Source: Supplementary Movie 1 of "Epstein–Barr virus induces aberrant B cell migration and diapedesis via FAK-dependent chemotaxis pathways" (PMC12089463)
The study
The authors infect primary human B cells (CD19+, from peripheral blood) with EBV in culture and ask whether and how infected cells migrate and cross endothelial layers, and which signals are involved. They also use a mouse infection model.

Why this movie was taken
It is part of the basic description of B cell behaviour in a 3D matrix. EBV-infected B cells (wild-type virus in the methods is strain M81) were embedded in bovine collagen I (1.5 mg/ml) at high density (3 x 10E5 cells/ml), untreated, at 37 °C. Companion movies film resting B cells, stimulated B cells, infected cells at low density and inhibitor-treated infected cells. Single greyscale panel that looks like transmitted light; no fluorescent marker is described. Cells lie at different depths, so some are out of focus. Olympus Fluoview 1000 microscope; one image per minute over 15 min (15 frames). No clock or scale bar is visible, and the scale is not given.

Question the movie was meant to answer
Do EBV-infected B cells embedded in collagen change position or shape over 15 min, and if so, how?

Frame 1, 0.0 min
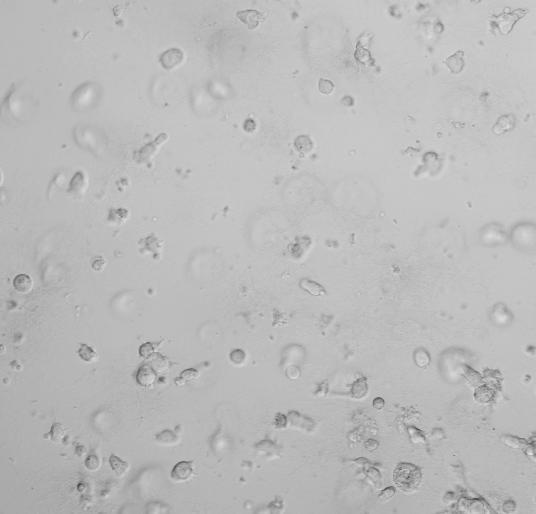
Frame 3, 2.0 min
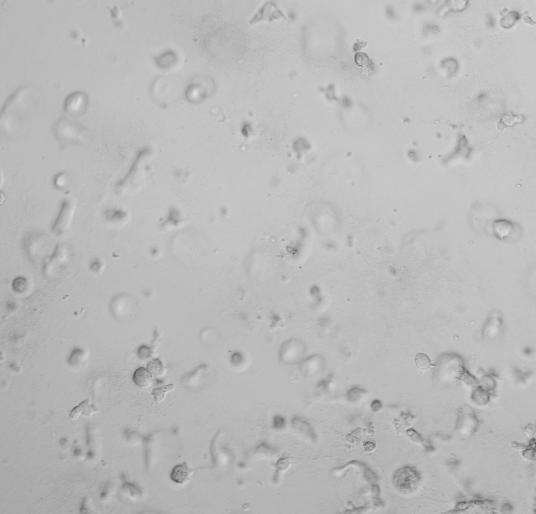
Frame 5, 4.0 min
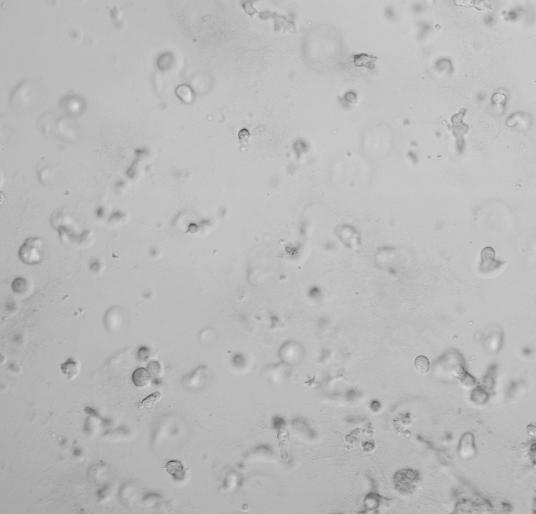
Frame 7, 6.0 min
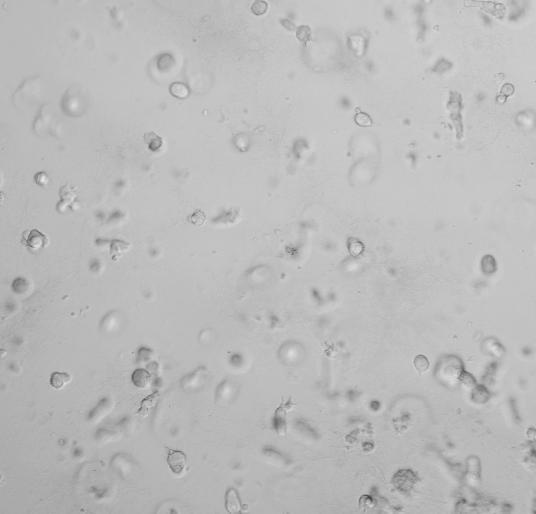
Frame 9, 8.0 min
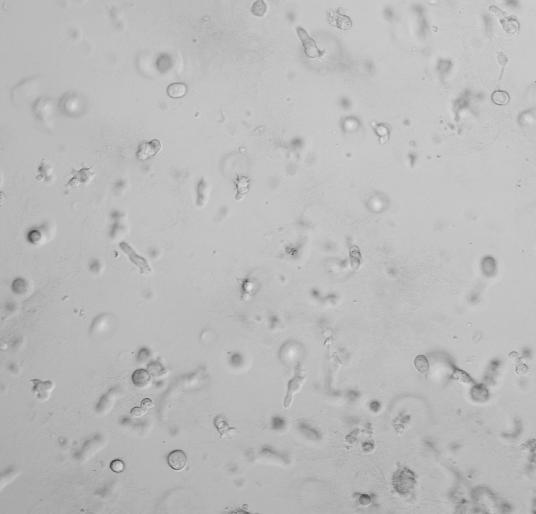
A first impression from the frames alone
Round cell glides almost straight for about three diameters with no visible front or tail. The frames show a smooth round to oval cell that starts blurred, comes into focus by about 3 min and keeps moving toward the left side of the field. It slows around 5-8 min, speeds up around 9-12 min, then slows again. Its neighbour shifts only a fraction of that distance. Other clear movers elongate, branch or trail tails, and their paths wander. Established work describes bleb-driven and friction-based amoeboid migration with little visible protrusion. Passive carriage in a fluid pocket or a push from an unseen cell is equally possible. The straight path and uneven speed of a rounded body are not explained by the protrude-and-retract model in the notes.

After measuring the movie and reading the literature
A rounded B cell glides without obvious protrusions
In one movie, 1 smooth rounded EBV-infected-culture B cell moved about two and a half cell widths along a nearly straight path while nearby debris stayed still, but images a minute apart cannot show whether it really lacked a front and tail.

The cause of this movement cannot be tested here: there are no beads, no fixed cells, no membrane or actin label, and only one image per minute. What follows concerns 1 cell in 1 movie.

Most infected B cells in this gel change shape vigorously as they move. This one is a smooth oval sliding left. After drift correction it travels 44.6 px over frames 3-15, about 2.6 cell diameters, with straightness 0.95. It starts at about 5 px/min, nearly halts (0.9), speeds up to 6.9 and slows again. Frames 1-2 are too blurred to use. So the observation holds.

The gel is not carrying it wholesale: sharp debris about 40 px away stays within about 1.3 px and the dark neighbour moves about 5 px after drift correction. Blurred cells across the field share no displacement. A local fluid pocket remains possible: the overlapping blurred cell and a second rounded mover also went left, although their timing matches poorly.

The claim of no front or tail is weaker. No protrusion is resolved, and edge texture to the front and below is near background while it detects one spiky cell nearby. But the upper side is hidden in the neighbour's halo, and thin, out-of-plane or brief protrusions would be missed. The cell also stretches and pinches in frames 4-5 (aspect ratio 1.54, 1.41). Its long axis lies within 15 degrees of travel in 9 of 13 frames, but a fixed horizontal axis fits as well, so I withdraw the claim that the axis turns with the path.

Nor is the straight path unusual: shape-changing cells in the same movie reach 0.84-0.89, and the paper plots individual values up to about 0.93.

No clear match appeared in 4 of 4 other movies opened, a weak absence since the tracker held the target only part of the way. Resting cells had no comparable track.

The paper reports straight segments and attributes migration to lamellipodia; its track and morphology panels in Figs 1-3 and Supp. Figs 1, 3, 4 and 5 do not describe a compact glide. The nearest paper I opened, a review of lymphocytes in collagen, describes simple-shaped amoeboid movement guided by shape change, but with polarised movers.

My best inference, about 60%, is ordinary amoeboid migration in a compact shape, undersampled by the imaging. A truly protrusion-free mode has about a 6% chance. Fast 3D imaging with membrane and actin labels and embedded beads would decide it.

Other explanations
1) Stage drift or whole-gel carriage: about 2%; field drift under 6 px, nearby debris still. 2) Flow in a local fluid pocket or layer: about 18%. For: smooth shape, fixed horizontal axis fits as well as a turning one, an overlapping blurred cell and the second rounded mover also go left, and 6 of 10 bright and 5 of 9 dark large movers go left. Against: median displacement of 70 bright tracks is -0.6,-0.4 px; step sizes of the second mover match weakly (r 0.29, dx 0.01); stop-go. Not excluded. 3) Push or pull by the overlapping blurred cell: about 10%. For: overlap in frames 3-8. Against: the fastest stretch, frames 11-14, comes after. 4) True protrusion-free movement by cortical flow, friction or fine blebs: about 6%. For: none resolved. Against: nothing specific shows it, and the sampling is too coarse. Remaining about 4%: tracking or optical effects of changing focus.

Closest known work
PMC2276041 (opened), the nearest: lymphocytes in 3D collagen move as simple-shaped amoeboid cells, largely integrin-independent and guided by shape change. Differs: its migrating T cells are hand-mirror shaped, paths tortuous, round cells sessile. What is left as new is only the look of 1 cell that moves straight while nearly round. PMC12089463 (source, opened): same cells, straight segments; presents movers as lamellipodial with uropods. PMC4328143 (opened): stable-bleb zebrafish cells, invariant shape, high persistence, cortical flow; differs in pear shape with a large bulb and in cell type. Abstracts only, not opened: PMC3212573 and PMC12148041 (gliding and swimming amoeboid cells), PMC12019219 (friction-based movement), PMC4222691 (LMP1, fascin and lymphocyte invasion).

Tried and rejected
Threshold segmentation jumped to the neighbour or failed in frames 11-13; replaced by ray fitting. Front-rear rim darkness dropped: shading is uneven and the still-cell control fits failed. Axis turning with the path withdrawn after comparison with a fixed axis. Elongation versus speed: no relation. A field-wide flow was tested and not found, but a local flow could not be tested. Low-density tracks over 18 px rejected as repeats. Absolute speed not given: no scale.

